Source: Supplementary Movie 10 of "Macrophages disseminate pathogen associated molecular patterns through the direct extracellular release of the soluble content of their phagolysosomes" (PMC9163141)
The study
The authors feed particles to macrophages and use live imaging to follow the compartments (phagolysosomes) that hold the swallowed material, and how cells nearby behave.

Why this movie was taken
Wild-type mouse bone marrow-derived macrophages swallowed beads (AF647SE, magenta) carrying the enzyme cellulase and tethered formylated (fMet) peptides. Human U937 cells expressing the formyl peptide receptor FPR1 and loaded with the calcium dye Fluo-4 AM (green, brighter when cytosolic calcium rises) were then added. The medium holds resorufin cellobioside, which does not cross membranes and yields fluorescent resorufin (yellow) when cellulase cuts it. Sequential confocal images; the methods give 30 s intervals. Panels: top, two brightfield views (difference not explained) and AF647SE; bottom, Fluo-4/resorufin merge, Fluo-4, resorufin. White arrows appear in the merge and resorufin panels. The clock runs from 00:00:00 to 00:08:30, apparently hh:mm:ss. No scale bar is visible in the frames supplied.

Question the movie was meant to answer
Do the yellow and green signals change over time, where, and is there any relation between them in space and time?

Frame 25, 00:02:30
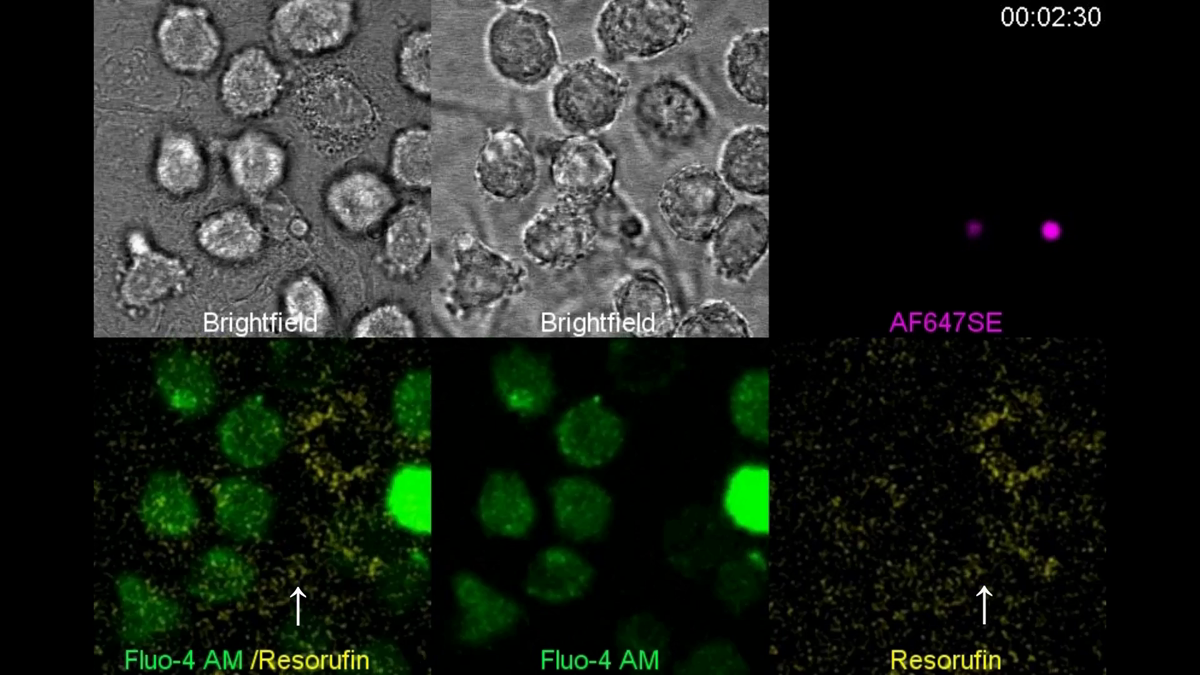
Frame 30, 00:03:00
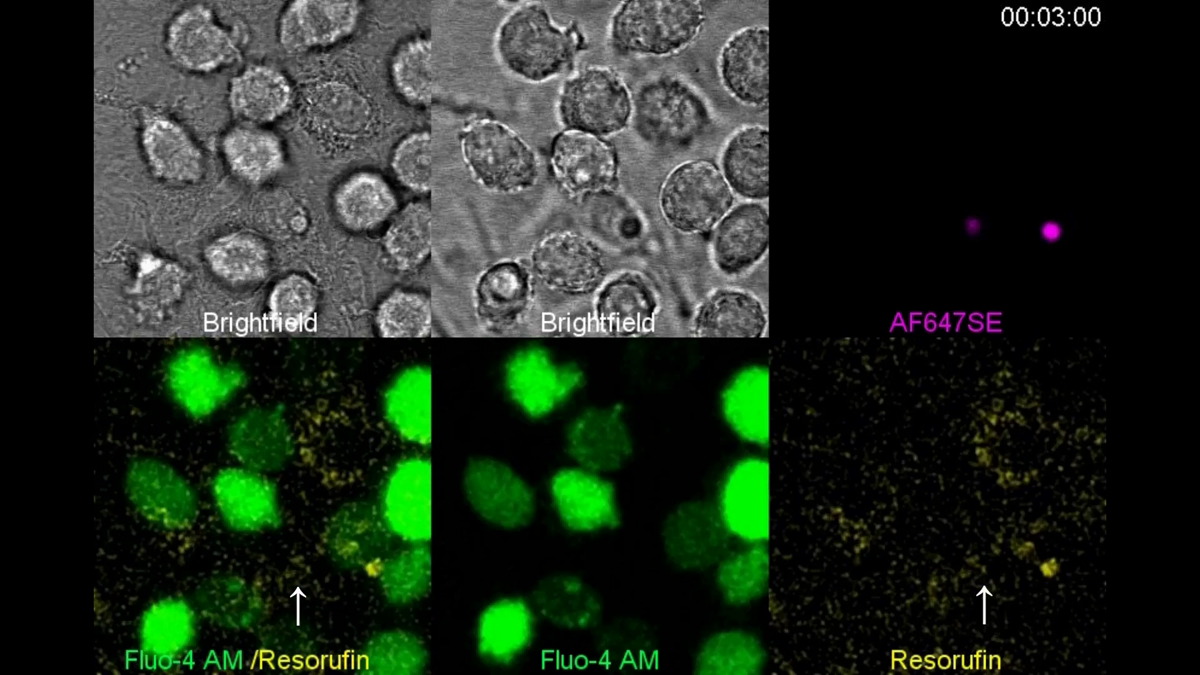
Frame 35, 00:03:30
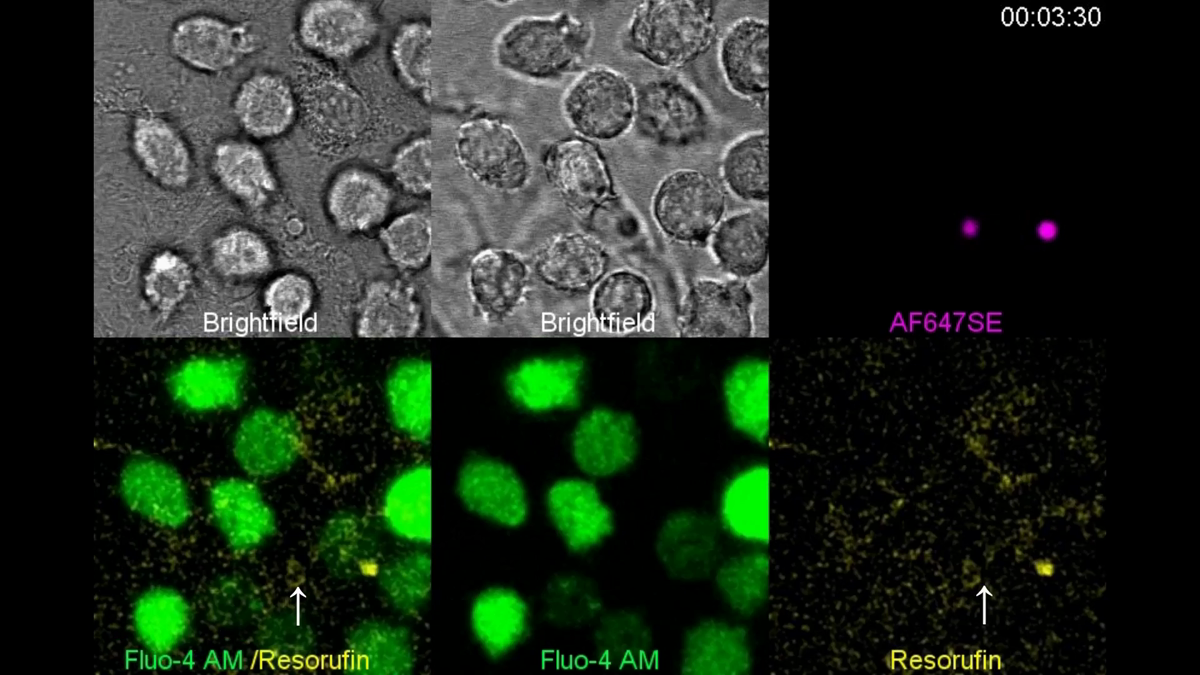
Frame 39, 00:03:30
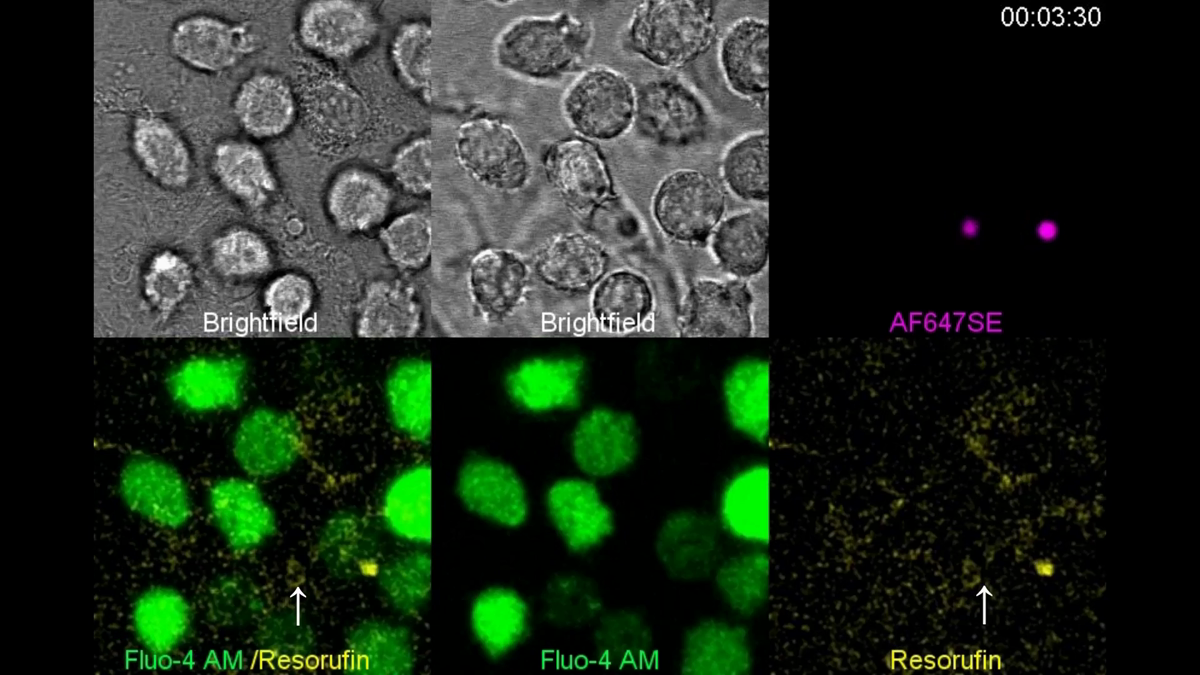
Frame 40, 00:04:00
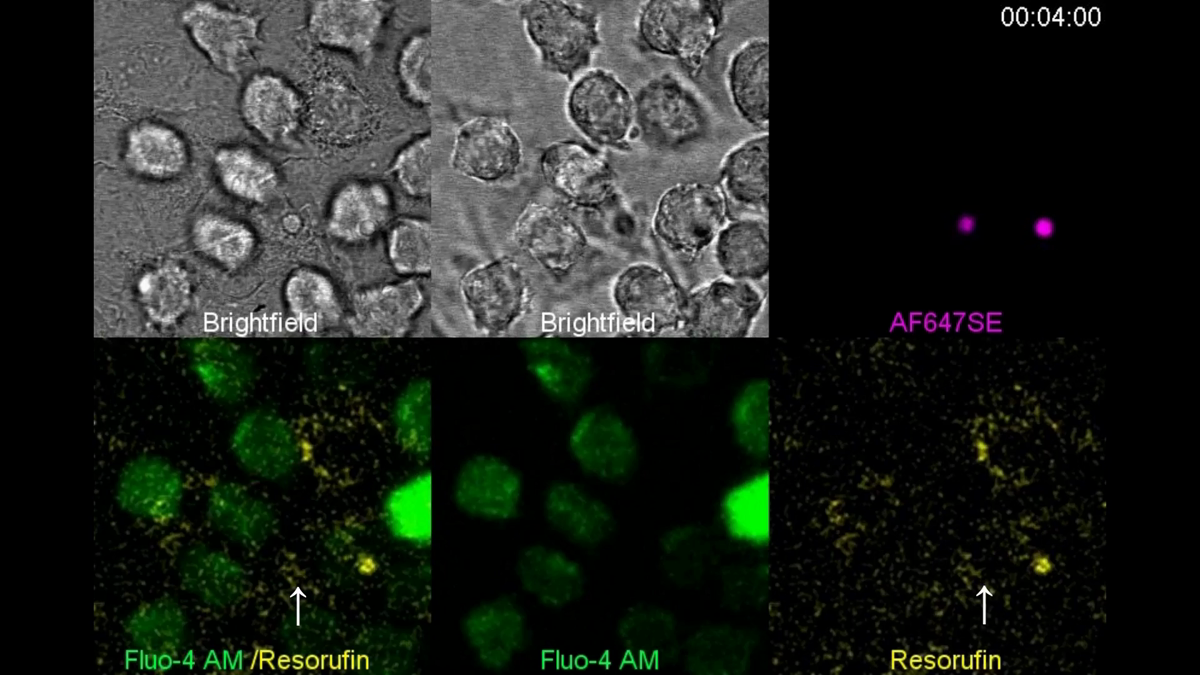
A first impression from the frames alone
Resorufin appears at the unarrowed bead in the same 30 s interval as a shared U937 calcium pulse. Seen: resorufin is near grain at 00:02:30, forms a compact spot at the second bead at 00:03:00 with steady AF647SE, and peaks at 00:03:30-00:04:00. Most trackable U937 cells raise Fluo-4 at 00:03:00 and fall by 00:04:00. The arrowed bead stays near noise. Known: the substrate is membrane-impermeant, and FPR1 couples to store calcium release. Inference: a phagolysosome opened briefly and released peptide. That is the relation the study was looking for, but it occurs once, the order is unresolved at 30 s, and the arrow marks the other bead.

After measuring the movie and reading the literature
Bead compartment lights up as neighbours' calcium jumps
In one event, a swallowed bead's compartment appears to open to the outside in the same 30-second image in which 7 of 9 measured neighbouring sensor cells show a calcium jump, and this is the event the authors present in Figure 10b.

Macrophages held beads carrying cellulase and formyl peptides. Yellow on a bead means outside substrate met the enzyme; a green rise in a U937 cell means its calcium went up. The first reader saw both in one interval, at the bead without the arrow.

What cannot be tested comes first. There is one such event, the order within 30 s is hidden, and no control movie with calcium cells exists, so cause and direction are inferred.

The observation holds. The file has 18 real images. Resorufin on the unarrowed bead went from 49 to 102 between 150 and 180 s, peaked at 128, and was still 71 at the end, while its reference dye was steady. In the same image calcium rose in 7 of 9 measured U937 cells; an eighth followed mainly one frame later and the ninth fell. By 240 s all were back to 0.64-1.36 of their earlier level. Bright green cells did not leak into yellow.

Several measurements count against a strong reading. The largest steps coincide, but with 17 possible steps that is a 1 in 17 result, and across all steps the signals do not correlate. One cell flashed alone at 30 s. There is no significant distance trend. The arrowed bead was briefly the brightest yellow spot at 60 s, without a shared pulse, but its yellow follows its reference dye, so that blip is mostly focus.

The likeliest explanation is the authors' own: brief opening, peptide release, FPR1 response. The transient shape fits U937 responses to fMLF without external calcium, though the calcium in the imaging medium is unknown. The main rival is chance alignment, since spontaneous spikes occur in related cells. The stronger support is the paper's population data: fewer fluxes with non-formylated peptide and in mutant macrophages.

The finding is not new. Figure 10b is this event, turned by 90 degrees, with boxes on the bead the movie leaves unarrowed, and the text cites the movie for it. Figure 3 and Supplementary Figures 3 and 10 show the assay and a related neutrophil experiment. The authors told a reviewer that arrows had been added to each video; in this one the arrow disagrees with the figure.

Resorufin spots alone recur in 3 of 3 other movies opened. The joint event cannot be checked elsewhere. Interest is low.

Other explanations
1. Chance alignment with a spontaneous or cell-to-cell (e.g. ATP) calcium pulse, about 12%. For: n = 1, p about 0.06, a lone flash at 30 s, spontaneous spikes in neutrophil-like HL60 cells (PMC12354650). Against: 7 of 9 cells rise together once, on the largest resorufin step; Met beads give few U937 fluxes, although the Met baseline is higher with neutrophils (about 25-65 per field).

2. Common cause, or peptide from an out-of-view bead, about 5%. For: far cells respond too. Against: resorufin steps at one bead only.

3. Calcium first, then opening, about 2%. Not excluded at 30 s; no evidence for it.

4. Artefact (focus, bleed-through, gain), about 1%. Against: steady AF647SE, stable background, resorufin outlasting Fluo-4.

Mechanism variant: substrate delivered by endocytic vesicles rather than direct opening. A reviewer raised it; the authors answer that flashes occur immediately after substrate is added, Supplementary Fig. 3b. This movie cannot test it.

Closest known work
PMC9163141 (opened; source): same event, same interpretation. Left as new: only the arrow mismatch and the lack of event-level statistics, which are not biology.
PMC4587941 (opened): bath-applied fMLF raises calcium in differentiated U937 cells, transient without external calcium; no macrophage source.
PMC12354650 (opened): fMLP calcium responses and spontaneous spikes in neutrophil-like HL60 cells; bears on the chance rival; no phagosome.
PMC9302974 and PMC2796722 (not opened, abstract openings only): non-lytic exit of Cryptococcus, and V-ATPase retrieval before phagosome exocytosis; whole cargo leaves, rather than soluble contents.

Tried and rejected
Distance dependence of calcium fold or timing: not significant. Step-by-step correlation of resorufin and Fluo-4: none (rho 0.20); only the largest steps coincide. Bleed-through: none away from the beads. Focus at the second bead: rejected. Independent opening at the arrowed bead at 60 s: not supported after the focus test. Repeated frames: collapsed to 18 points. The first resorufin traces of Movies 4 and 6 were spoiled by the white arrows and redone with arrows masked.

